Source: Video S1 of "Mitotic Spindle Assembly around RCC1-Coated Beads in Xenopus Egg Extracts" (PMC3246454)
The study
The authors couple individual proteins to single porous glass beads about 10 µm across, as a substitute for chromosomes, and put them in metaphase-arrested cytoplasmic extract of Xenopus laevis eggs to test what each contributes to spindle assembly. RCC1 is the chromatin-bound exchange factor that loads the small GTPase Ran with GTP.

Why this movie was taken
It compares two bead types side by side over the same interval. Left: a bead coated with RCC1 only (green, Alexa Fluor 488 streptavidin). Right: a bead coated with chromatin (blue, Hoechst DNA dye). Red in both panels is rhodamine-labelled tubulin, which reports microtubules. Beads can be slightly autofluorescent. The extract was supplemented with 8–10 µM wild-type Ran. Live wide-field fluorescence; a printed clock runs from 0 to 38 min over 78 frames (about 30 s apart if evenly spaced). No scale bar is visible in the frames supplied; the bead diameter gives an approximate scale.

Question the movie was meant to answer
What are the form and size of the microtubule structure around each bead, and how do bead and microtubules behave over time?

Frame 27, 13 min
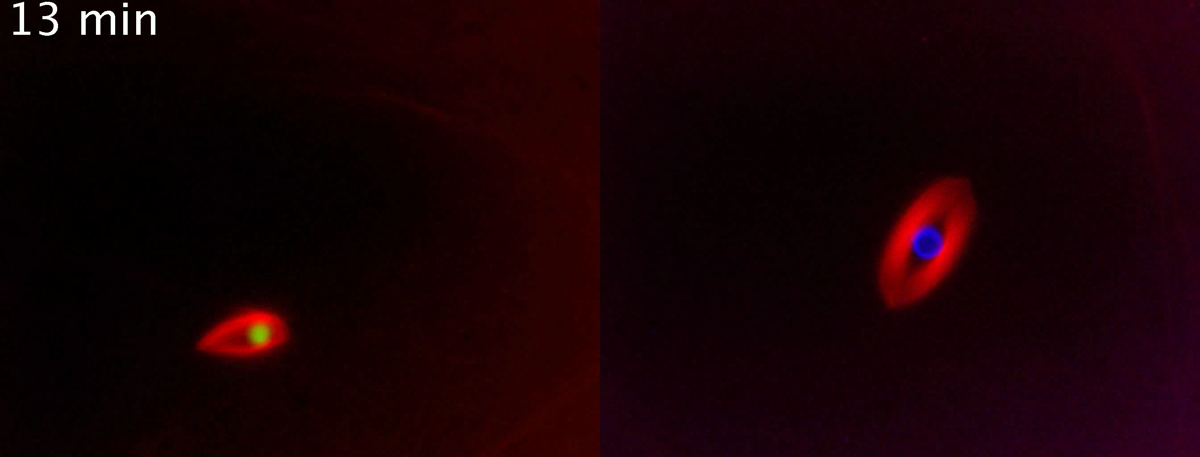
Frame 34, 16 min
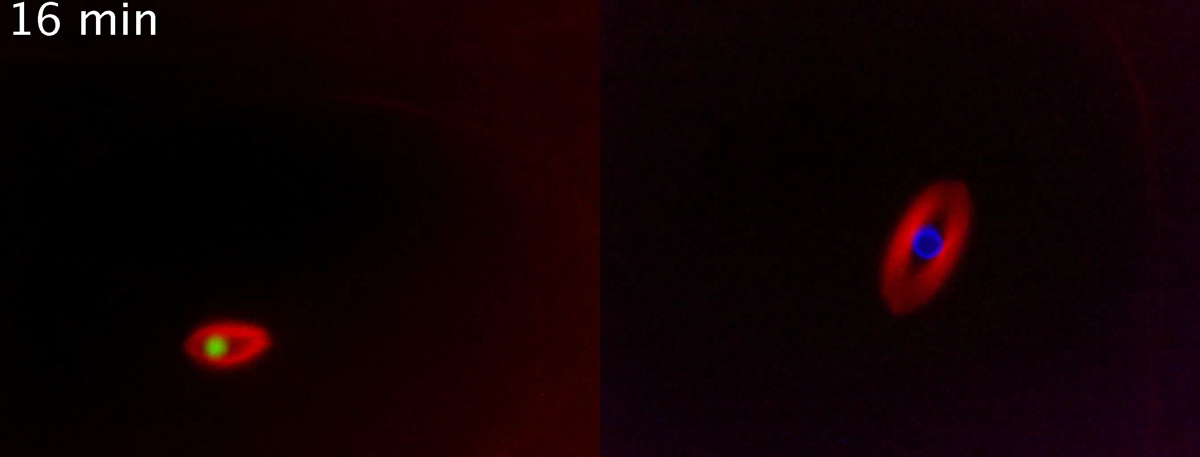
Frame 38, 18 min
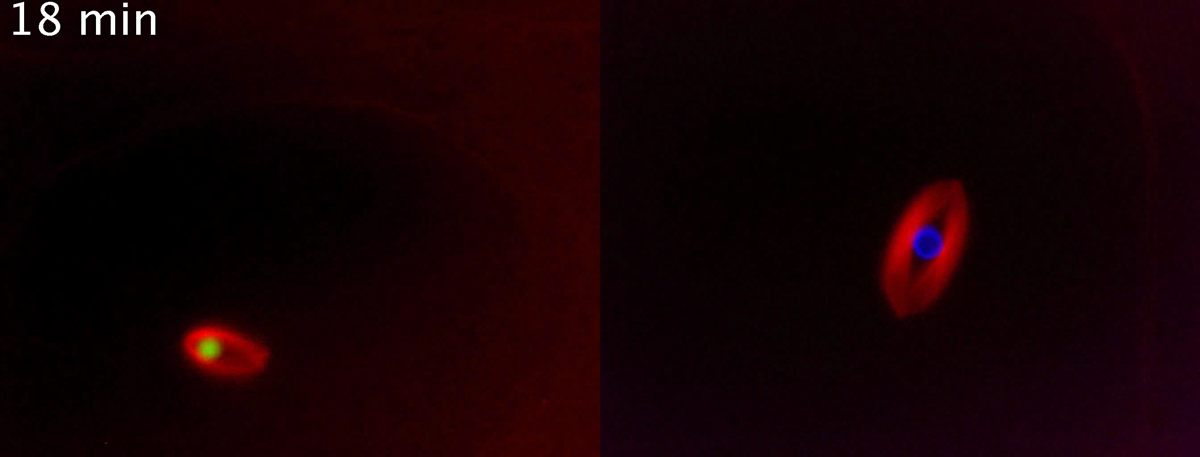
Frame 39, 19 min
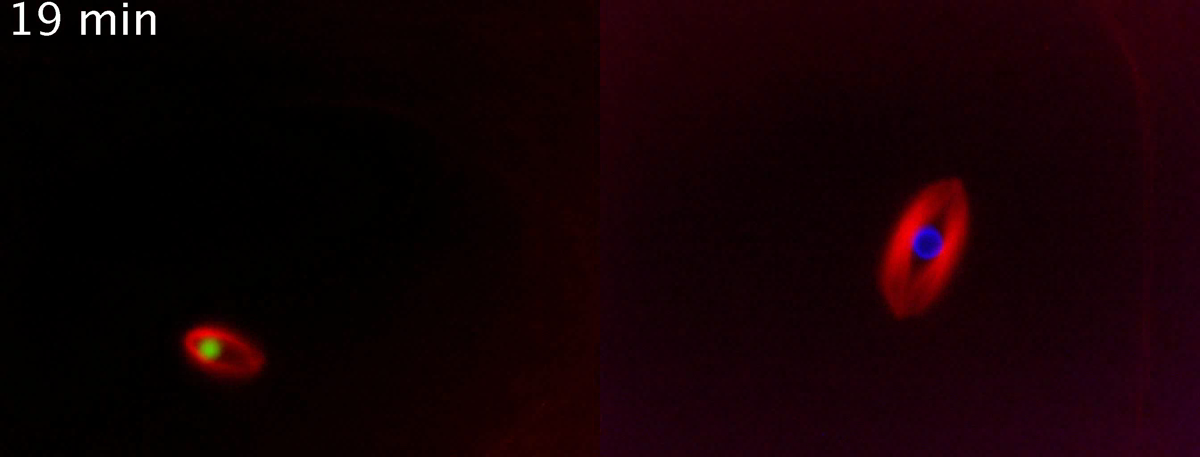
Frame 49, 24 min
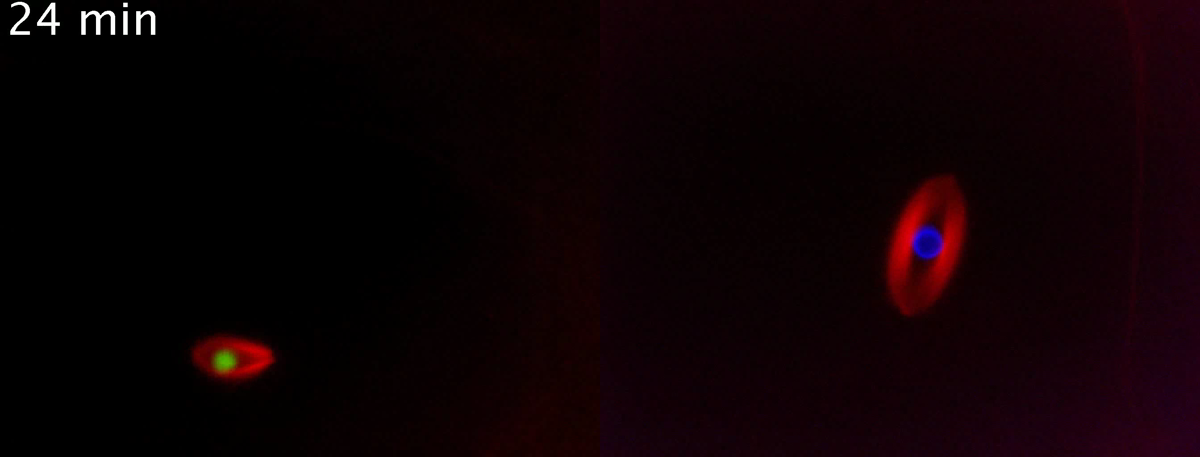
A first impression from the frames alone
The cap beside the stalled bead brightens before the bead leaves, like a delayed feedback oscillator. Seen: the cap ahead of the bead was dim at 16 min, bright by 18-19 min while the bead was stalled, and the bead left within about half a minute after 19 min. At the other end the new cap brightened by 22-23 min, before and during the next reversal. Established: egg-extract spindle microtubules turn over in tens of seconds, so rebuilding in one to two minutes is possible. Inference: the RCC1 bead may create the force that expels it, because assembly follows the RanGTP source with a delay. That would give oscillation without a separate switch in motors.

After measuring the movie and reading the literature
Spindle ends refill late as bead shuttles
In three spindles whose RCC1-coated bead shuttled from pole to pole, the end the bead approached was usually poor in microtubules and filled in over the next minute or two, before and after the bead turned round; whether this filling is what pushes the bead back is not shown.

The test that would show cause, holding a bead still or changing its RCC1 dose, cannot be run on these movies, and the timing tests that could be run do not establish it. Over 30 turns in three oscillating spindles, the near end became the brighter one before the bead turned in 9, after it in 15, and not within 5 frames in 6. Asymmetry also added no clear power to predict the next bead step.

What is seen is a late refill. In the main movie, left-pole tubulin is lowest (86 grey levels) as the bead crosses the middle at frame 32, 109 at the turn (frame 36), and 136 at frame 41 as the bead leaves; the opposite pole falls from 138 to 75. The first reader's 'bright before departure' is right in the image, where the bead stands still in frames 36-39. Relative to the spindle it has begun to return by frame 37, and brightening runs on through the departure.

The near end was the dimmer one 1.5 min before the turn in 26 of 30 turns, was rising before it in 26 and after it in 28. Tubulin asymmetry lags bead position by 3.5, 3.75 and 3.25 frames in RCC1, RCC1+EB1 and a second RCC1 spindle, about 1.6-1.9 min. The last is the weakest: its first 40 frames are not significant, and uncorrected intensity rose before only 5 of 11 turns. Rendered spindles returned the lags put in, and a ratio removes gain and bleaching.

The paper reports the oscillation and proposes pushing by growing plus ends, with the bead meeting a denser array at the far pole. It plots bead position and spindle length only; I opened all four figures and both supplementary ones. In these three spindles the far end was usually sparse on approach and filled late. That matters because, without inertia, a fixed gradient would centre a bead, whereas late filling could sustain oscillation.

Two explanations remain close. In late feedback (0.55) the bead builds the microtubules that later expel it. In a wake (0.3) something else moves the bead and tubulin is left behind. For feedback, bead position predicted the next change in asymmetry better than velocity did in 5 of 5 spindles, by small margins, and filling starts while the bead still approaches. For a wake, asymmetry never leads. New assembly, RanGTP and pushing force are untested. The delay is several times the reported 16-20 s microtubule lifetime, so a slower step may set it.

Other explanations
1. Wake: something else drives the bead and bright tubulin is left behind it. Probability 0.3. For: s does not lead velocity; equalising follows the turn in 15 of 24 timed turns; s adds little to prediction of the next step. In near-sinusoidal motion v~-s and ds/dt~p are two views of one relation. Against: the near end starts to fill before the turn in 26 of 30 turns, while the bead is still moving toward it, although its slowing then could also produce this; wake with memory fits worse than position in 5 of 5 spindles (in-sample R2 0.003 main, 0.24 EB1); a wake does not explain reversal.

2. Switch in motors or in bead attachment as main cause. Probability 0.1. No motor was inhibited on these beads, so untested.

3. Static gradient only, as in the paper's wording that the bead 'encounters a higher density' at the far pole. Probability 0.03. Velocity on p R2=0.00 main and EB1, 0.03 S4 left; the near end was the dimmer one 1.5 min before the turn in 26 of 30 turns. Four turns, all but one in S4 left's class of small asymmetry, do not fit this pattern.

4. Imaging artefact. Probability 0.02. Bead shadow or bleed-through would be in phase with p (measured zero-lag r 0.09); ratio removes gain; synthetic control passed; repeats in separate movies.

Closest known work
Nearest: PMC3246454, the source (opened). Same beads, oscillation and a pushing proposal. Left as new: the time course of tubulin at each pole, its lag of about 1.75 min behind the bead, and that the end is usually still sparse on approach.

PMC5814149 (opened at passages): extract spindles; lifetime 16-20 s, autocatalytic nucleation limited by active nucleators. A candidate slow step; no moving source or oscillation in the passages read.

PMC4664287 (opened at passages): metaphase kinetochore oscillations modelled with a position-dependent polar ejection force and K-fibre state switching. Same kind of motion; these beads have no kinetochores.

PMC2664963 (opened at passages): DNA beads in mouse eggs stay at the equator in metaphase (over 50 spindles); no oscillation.

Abstract openings only, not opened: PMC10284841 (branching nucleation at chromosomes), PMC4742958 (Kid/NuSAP and chromosome oscillation), PMC11297845 (spindle oscillation models).

Ten searches, open PMC titles and abstracts only, found no report of this lag; theory elsewhere may exist.

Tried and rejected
Claim that the turn comes when the near end becomes the brighter: rejected as a rule (9 before, 15 after, 6 without a crossing, of 30). Brightening confined to the stall: rejected. A lead of asymmetry over velocity: looked for, not found (best lag 0 to +0.5 frame). Asymmetry as predictor of the next bead step: no clear gain in the 3 oscillating spindles. In S4 left velocity on s is only R2=0.32, and frames 1-40 are weak. Position-only force: R2 0.00-0.03. Wake with memory: worse than position in 5 of 5, by small margins. Lags of stationary beads (R203K 3.5, chromatin 5.5 frames) come from tiny drift and are not relied on; R203K surrogate p=0.08. Stationary beads also show velocity-asymmetry correlations of -0.4 to -0.5, so that correlation alone is not specific to oscillators. Decay time of asymmetry: not fixed by the data.

